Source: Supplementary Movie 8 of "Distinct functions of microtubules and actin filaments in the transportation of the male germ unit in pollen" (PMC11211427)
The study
The authors use live imaging of Arabidopsis thaliana pollen, with drugs and mutants, to ask what microtubules, actin filaments and their motors do in moving the male germ unit (the vegetative nucleus, VN, plus two sperm cells) during pollen germination and tube growth.

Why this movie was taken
It follows actin filaments and the VN together in one growing pollen tube; no drug treatment is indicated. Plants came from crossing the Lifeact-mCherry line (actin filaments, magenta) with the Lat52:H2B-GFP line (VN, green). The sperm cells are not labelled. Three stacked panels show the same field: actin (top), VN (middle), merge (bottom). White arrowheads are the authors' marks for contact sites of actin filaments with the VN's leading edge; arrows, where drawn, mark contacts with its trailing edge. Confocal imaging, 60x objective. The printed clock runs from 0 to 750 s, with about 26 distinct frames, so roughly 30 s apart. Scale bar 10 µm.

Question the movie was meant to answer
How does the VN move in a growing pollen tube, and when, if at all, are its leading and trailing edges in contact with actin filaments?

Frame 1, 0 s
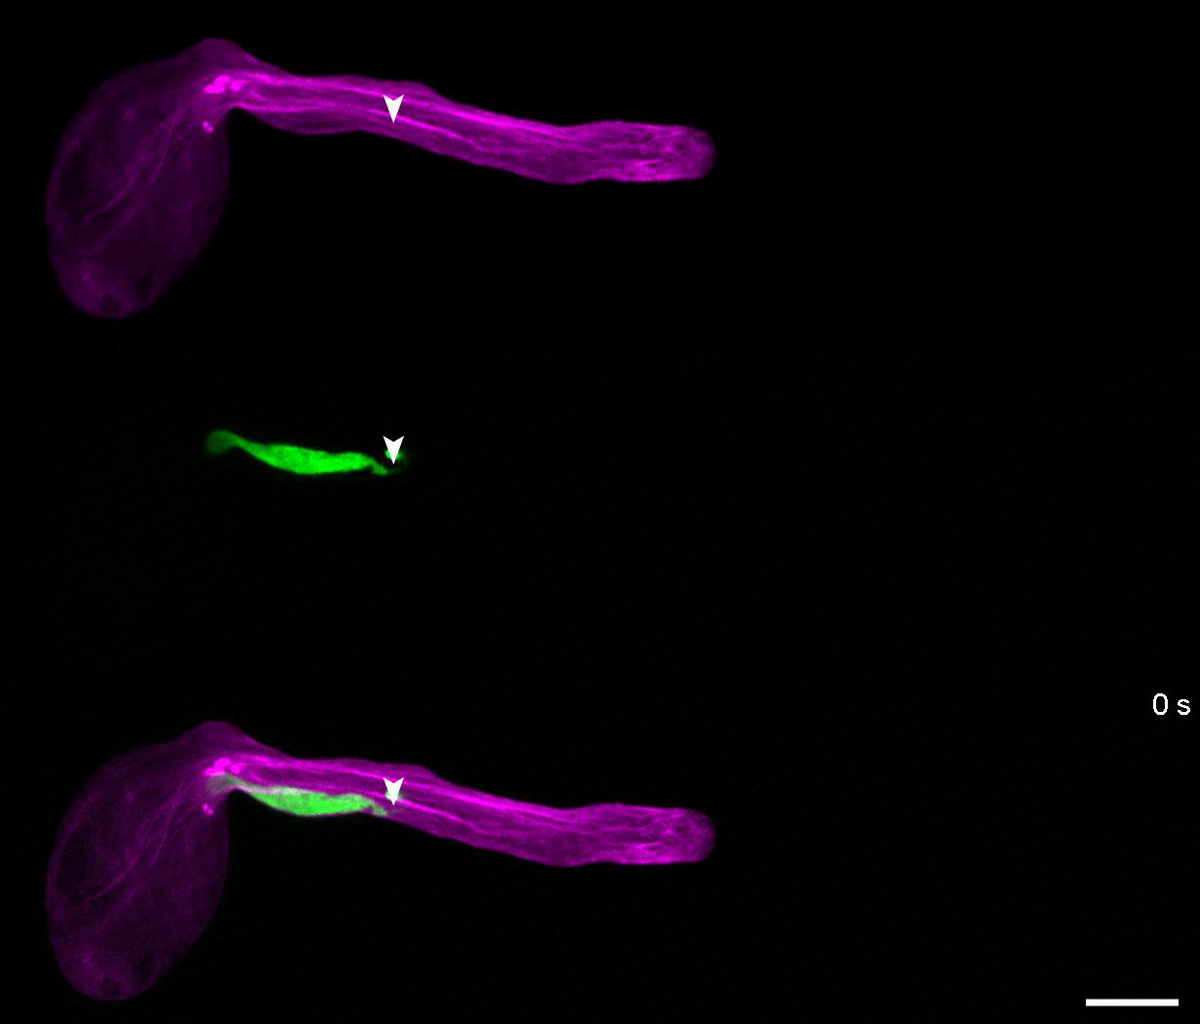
A pollen tube is a single tip-growing cell, the vegetative cell, which carries its own nucleus (VN) and two sperm cells toward an ovule. The sperm cells are unlabelled here, so only the VN can represent the male germ unit. In angiosperm tubes generally, actin cables along the shank carry myosin-driven organelles and vesicles, while finer, dynamic actin near the apex helps focus secretion and wall expansion. Microtubules and their motors also act on the germ unit. The experiment asks whether actin touches the VN's front or rear as it travels.

At the start, the tube has already extended about 50 µm from the grain. Lifeact marks long, roughly axial bundles through the shank, shorter and less ordered filaments just behind the tip, and only sparse strands in the grain, so the tube has the actin organisation expected of a growing cell. The H2B-labelled VN has entered the tube, with its rear still at the grain–tube junction and its front some 34 µm behind the apex. It is drawn out to about 20 µm, with a thick middle, a tapered tail and a thin, irregular front. That shape suggests pulling or confinement, but one frame cannot separate these. The authors mark a contact where the front meets an actin bundle; whether it bears force is untested.

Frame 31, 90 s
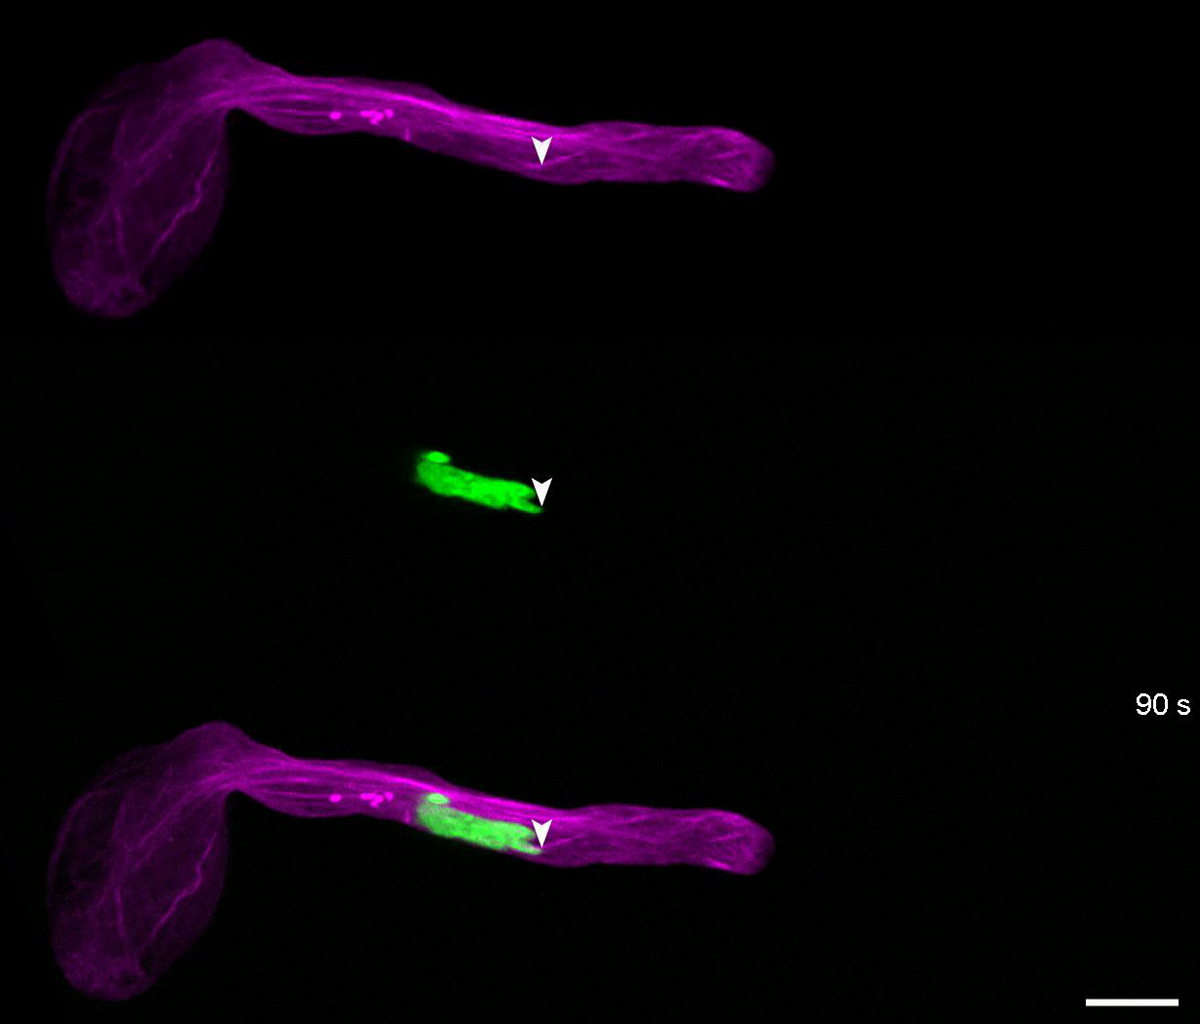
The vegetative cell is moving its nucleus up the tube faster than the tip grows: the apex extends about 6.5 µm while the VN's front advances about 15 µm and its rear about 23 µm, clearing the grain and cutting the front-to-apex gap to about 25 µm. The two ends do not move together. The rear comes forward in every interval, but the front hardly moves in the first 30 s, then surges about 10 µm as it narrows to a point. The VN thus shortens, stretches and shortens again, ending near 14 µm.

The authors mark actin contact at the pointed front at 60 s and on one prong of a forked front at 90 s, but none at the stalled 30 s stage. That fits local pulling on the leading edge, probably along actin, though microtubule motors and streaming remain possible. Bright Lifeact-positive bodies of unknown identity follow behind. A small body, brighter for H2B than the rest of the VN, lies beside the front at 30 s and beside the rear by 60 s. It slips about 3 µm back toward the grain while the VN moves forward past it, then is carried forward again by 90 s, so it is not fixed to one place on the nucleus.

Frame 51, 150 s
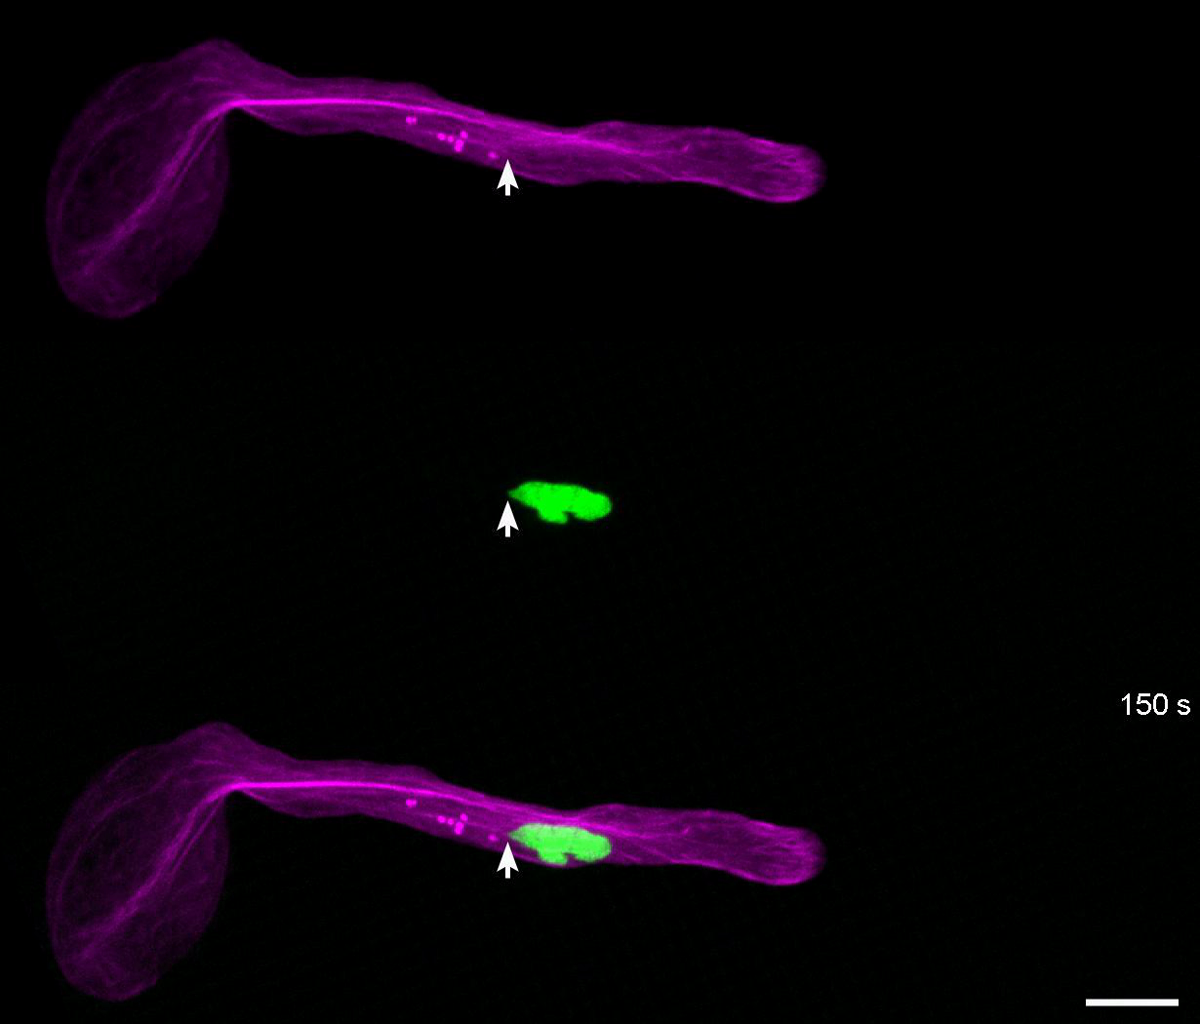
The vegetative cell keeps moving its nucleus forward, but the VN now changes shape: its front rounds off and its rear is drawn to a point. The front advances about 3 µm by 120 s and about 4 µm more by 150 s, while the rear gains about 10 µm, mostly in the last 30 s, so the VN shortens to about 11 µm. The tip extends about 5.5 µm, so the front-to-apex gap narrows only to about 23 µm.

The authors mark front contact at 120 s, but rear contact alone at 150 s. The front moves at least as fast once its mark has gone, which suggests a visible front contact is not needed at every moment. Actin at the pointed rear could be guiding it; any restraint is weak, because the rear makes its larger step just before that contact is marked. Meanwhile, a thick bundle now runs from the grain into the shank, showing rapid bundle remodelling.

The Lifeact-positive bodies roughly match the VN's pace, suggesting shared transport or streaming. The small H2B body moved forward along the VN by 120 s and is no longer distinct at 150 s, so simple overtaking does not explain it.

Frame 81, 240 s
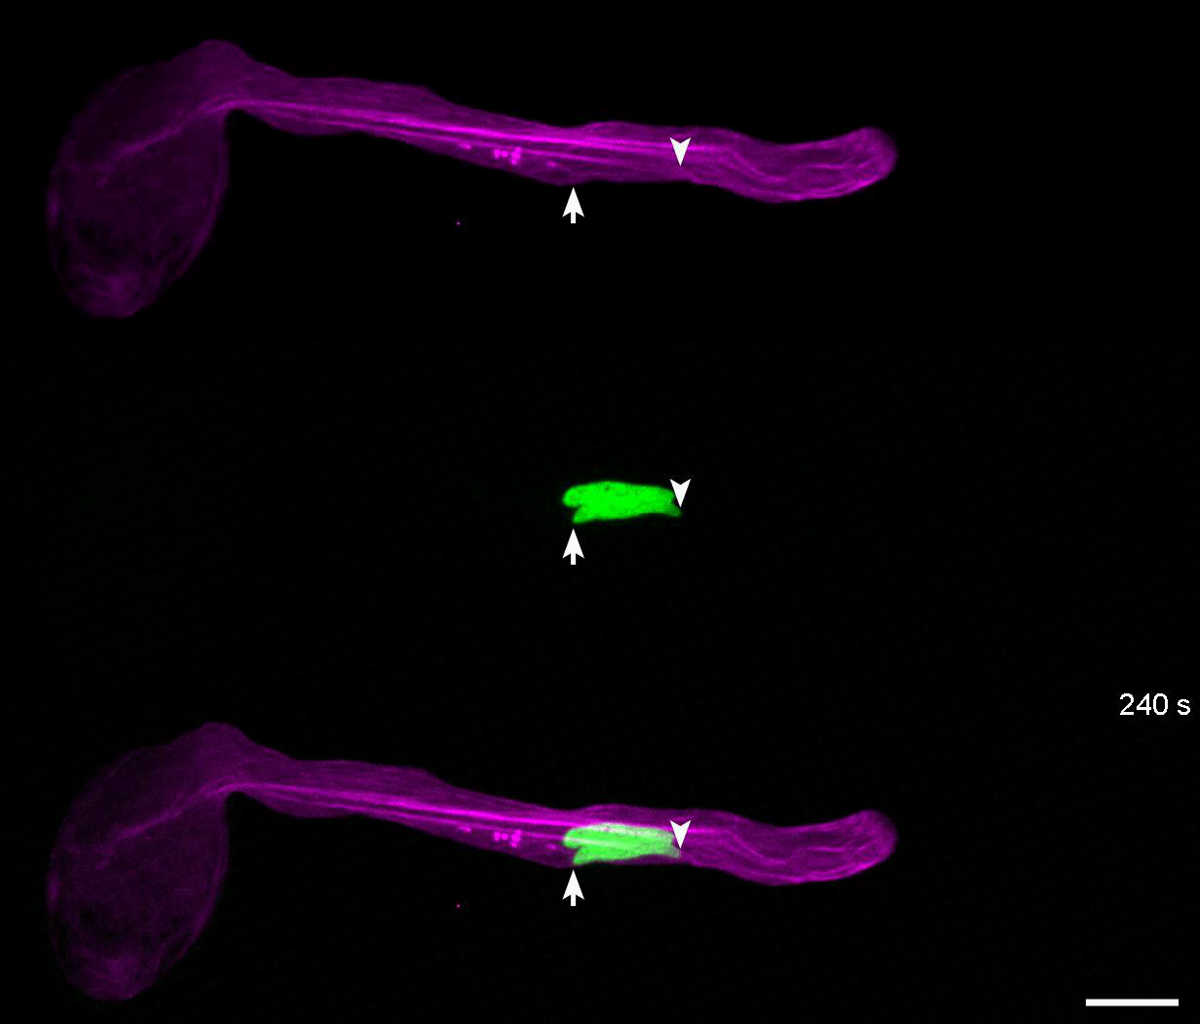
The vegetative cell has shifted from closing the distance to holding it: the nucleus now travels at about the tip's pace. The apex extends about 8 µm and the VN's front about 7.5 µm in 90 s, so the gap stays near 23–24 µm. Tip growth has not sped up; the VN has slowed. In longer Arabidopsis tubes the VN keeps a constant distance behind the apex, about 65 µm in one study (PMC7529407), and this much shorter gap may be an early form of that balance or only a passing one.

The thick actin bundle reaches past the VN toward the subapex by 180 s, then gives way to several thinner parallel cables alongside the nucleus, while its stretch in the grain fades. The VN probably moves along this reorganised track. The authors mark no contact at 180 s, rear contact at 210 s, and both ends at 240 s, when the rear is forked and the front has a tapered corner. The VN advances throughout, so marked rear contact does not stop it, though its slight lengthening could reflect opposing forces. The Lifeact-positive bodies still keep pace behind. The small H2B-dense body shows again on one flank at mid-nucleus at 180 s, then is lost against the VN.

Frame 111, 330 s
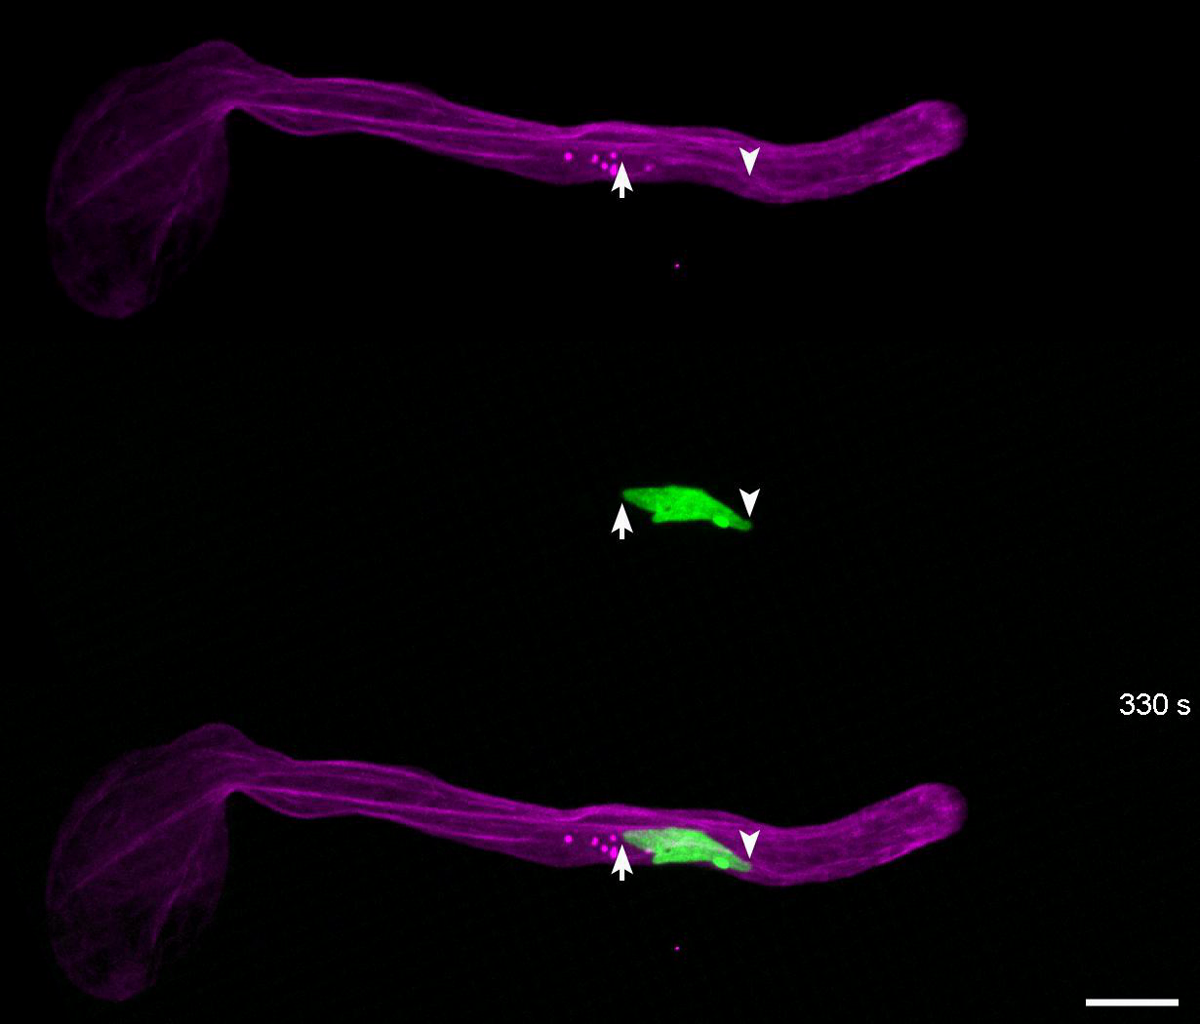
The vegetative cell still keeps its nucleus about 23–24 µm behind the apex, but not by moving it steadily. The front gains about 5 µm by 270 s as its corner is drawn into a point, then only about 1.3 µm per 30 s. The apex grows a steadier 2.5–3 µm per 30 s, so a briefly narrowed gap reopens.

The authors mark front contact throughout, where the point meets actin along one flank before the tube bends. Contact thus accompanies both fast and slow advance, so its presence alone does not set speed.

The rear slows, then nearly stops after 300 s as it sharpens and rear contact is marked again. The Lifeact-positive bodies keep advancing and catch up with it, so they are not rigidly coupled to the VN. This favours local restraint on the rear, probably by actin, though rear contact did not stop it earlier. A compact H2B-positive body reappears and moves toward the front; its identity is unclear. The thick grain-to-shank bundle returns by 300 s and thins by 330 s, showing continued turnover.

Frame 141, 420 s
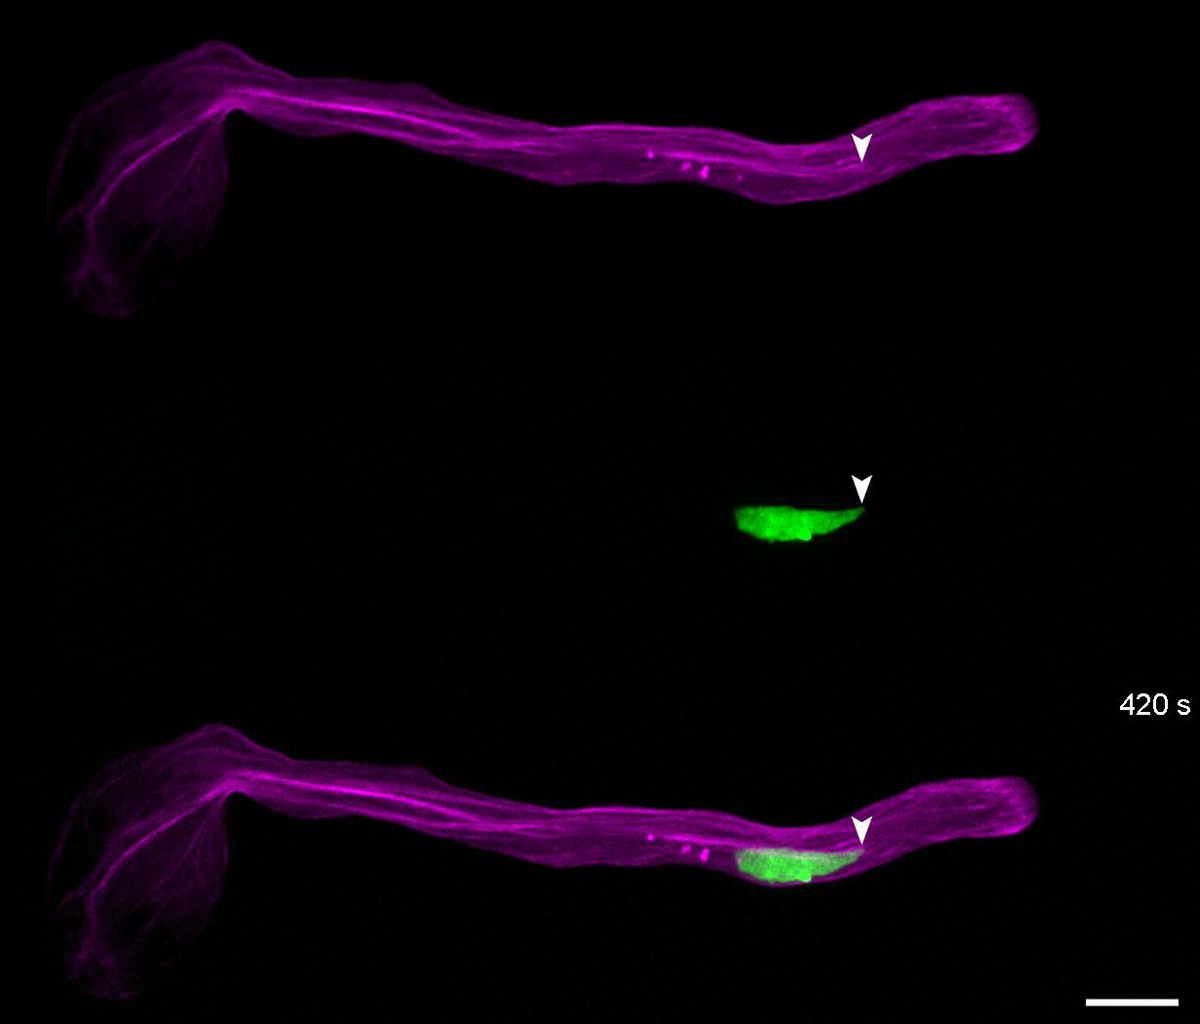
The vegetative cell moves its nucleus faster than the tip again: the VN's front gains about 11 µm in fairly even steps while the apex grows about 8 µm, cutting the gap from roughly 24 to 20 µm. The earlier 23–24 µm gap was therefore a plateau, not a tightly fixed distance.

The rear, nearly stopped at 330 s, moves off as its point becomes blunt and its marked actin contact disappears. This fits release of a restraint, though the front speeds up too. It does so at 360 s while blunt and without a marked contact; marked contact returns at 390–420 s as it tapers. The front then follows the tube around its bend, meeting cables alongside the nucleus, so actin may guide direction as much as pull.

The Lifeact-positive bodies lag, partly catch up by 390 s, then lag again, confirming loose coupling. The H2B-dense body falls back to mid-nucleus by moving more slowly than the VN, then travels with it. In the grain, actin gathers into a thick bundle continuous with the shank.

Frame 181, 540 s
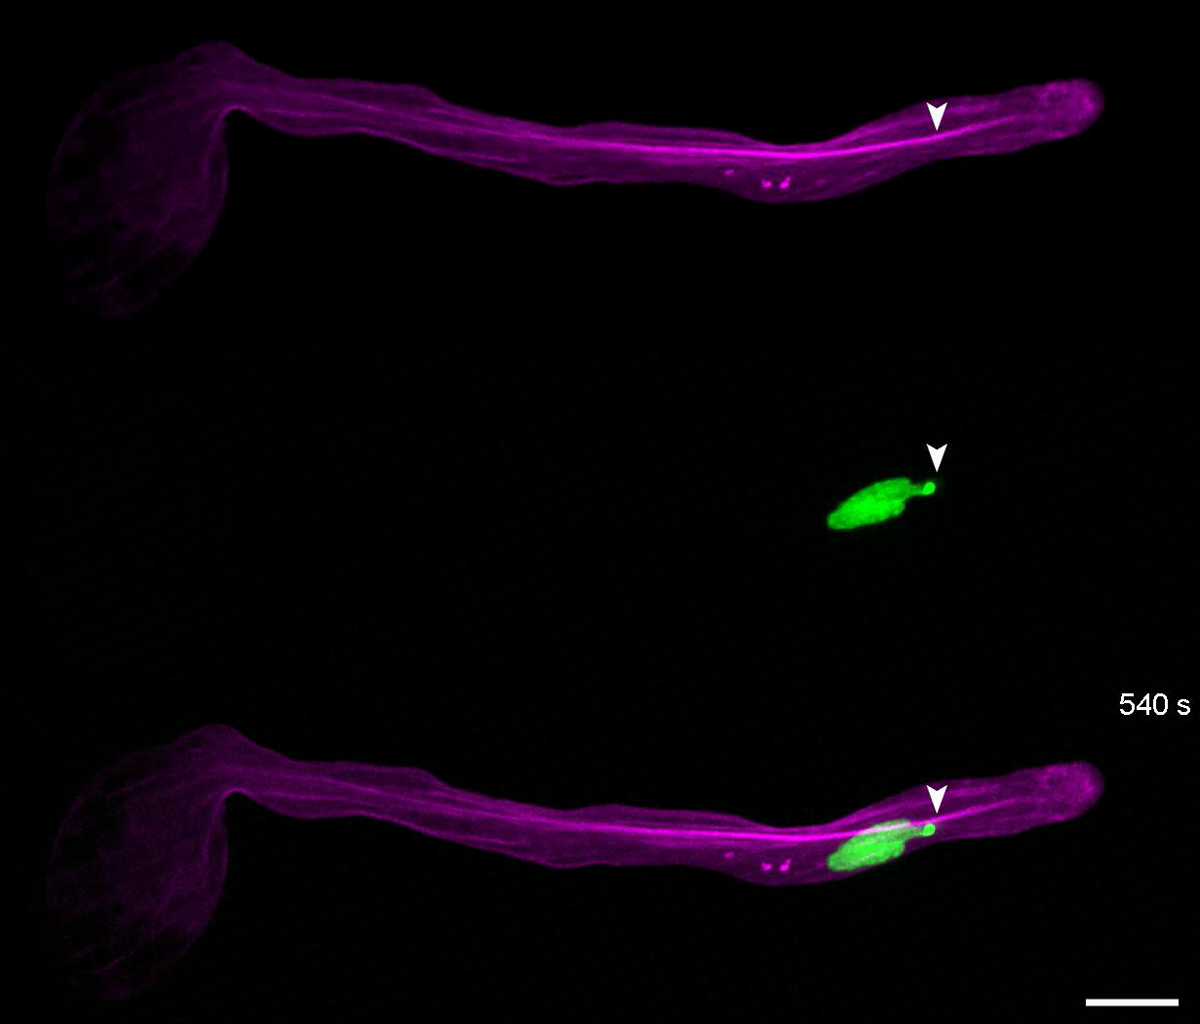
The vegetative cell lets its nucleus pause, then moves it on again with a small H2B-positive knob in the lead. By 450 s the VN's tapered front has become blunt while its rear comes up about 4.5 µm, so the VN shortens from about 14 to 10 µm. Neither end then advances until 480 s, and continued tip growth reopens the gap from 20 to about 24 µm. The front next gains 3.5–4.5 µm per 30 s with the rear following, while tip growth almost stops in the last step, at about 0.3 µm, returning the gap to about 18 µm.

The knob appears at the front at 480 s, protrudes by 510 s joined only by a dim link, and sits on a short neck at 540 s. It is about 1.3 µm wide and brighter for H2B than the VN, so it is probably the same dense body seen earlier on the VN's flank, now tethered ahead of it. In another tube of this study such a body leaves the VN altogether and travels ahead, so a discrete chromatin body is as likely as a lobe. Actin contact is marked there only at 540 s, after motion resumed, so visible contact does not explain the restart. By then actin has consolidated into one long cable passing the VN, while the grain's thick bundle has gone.

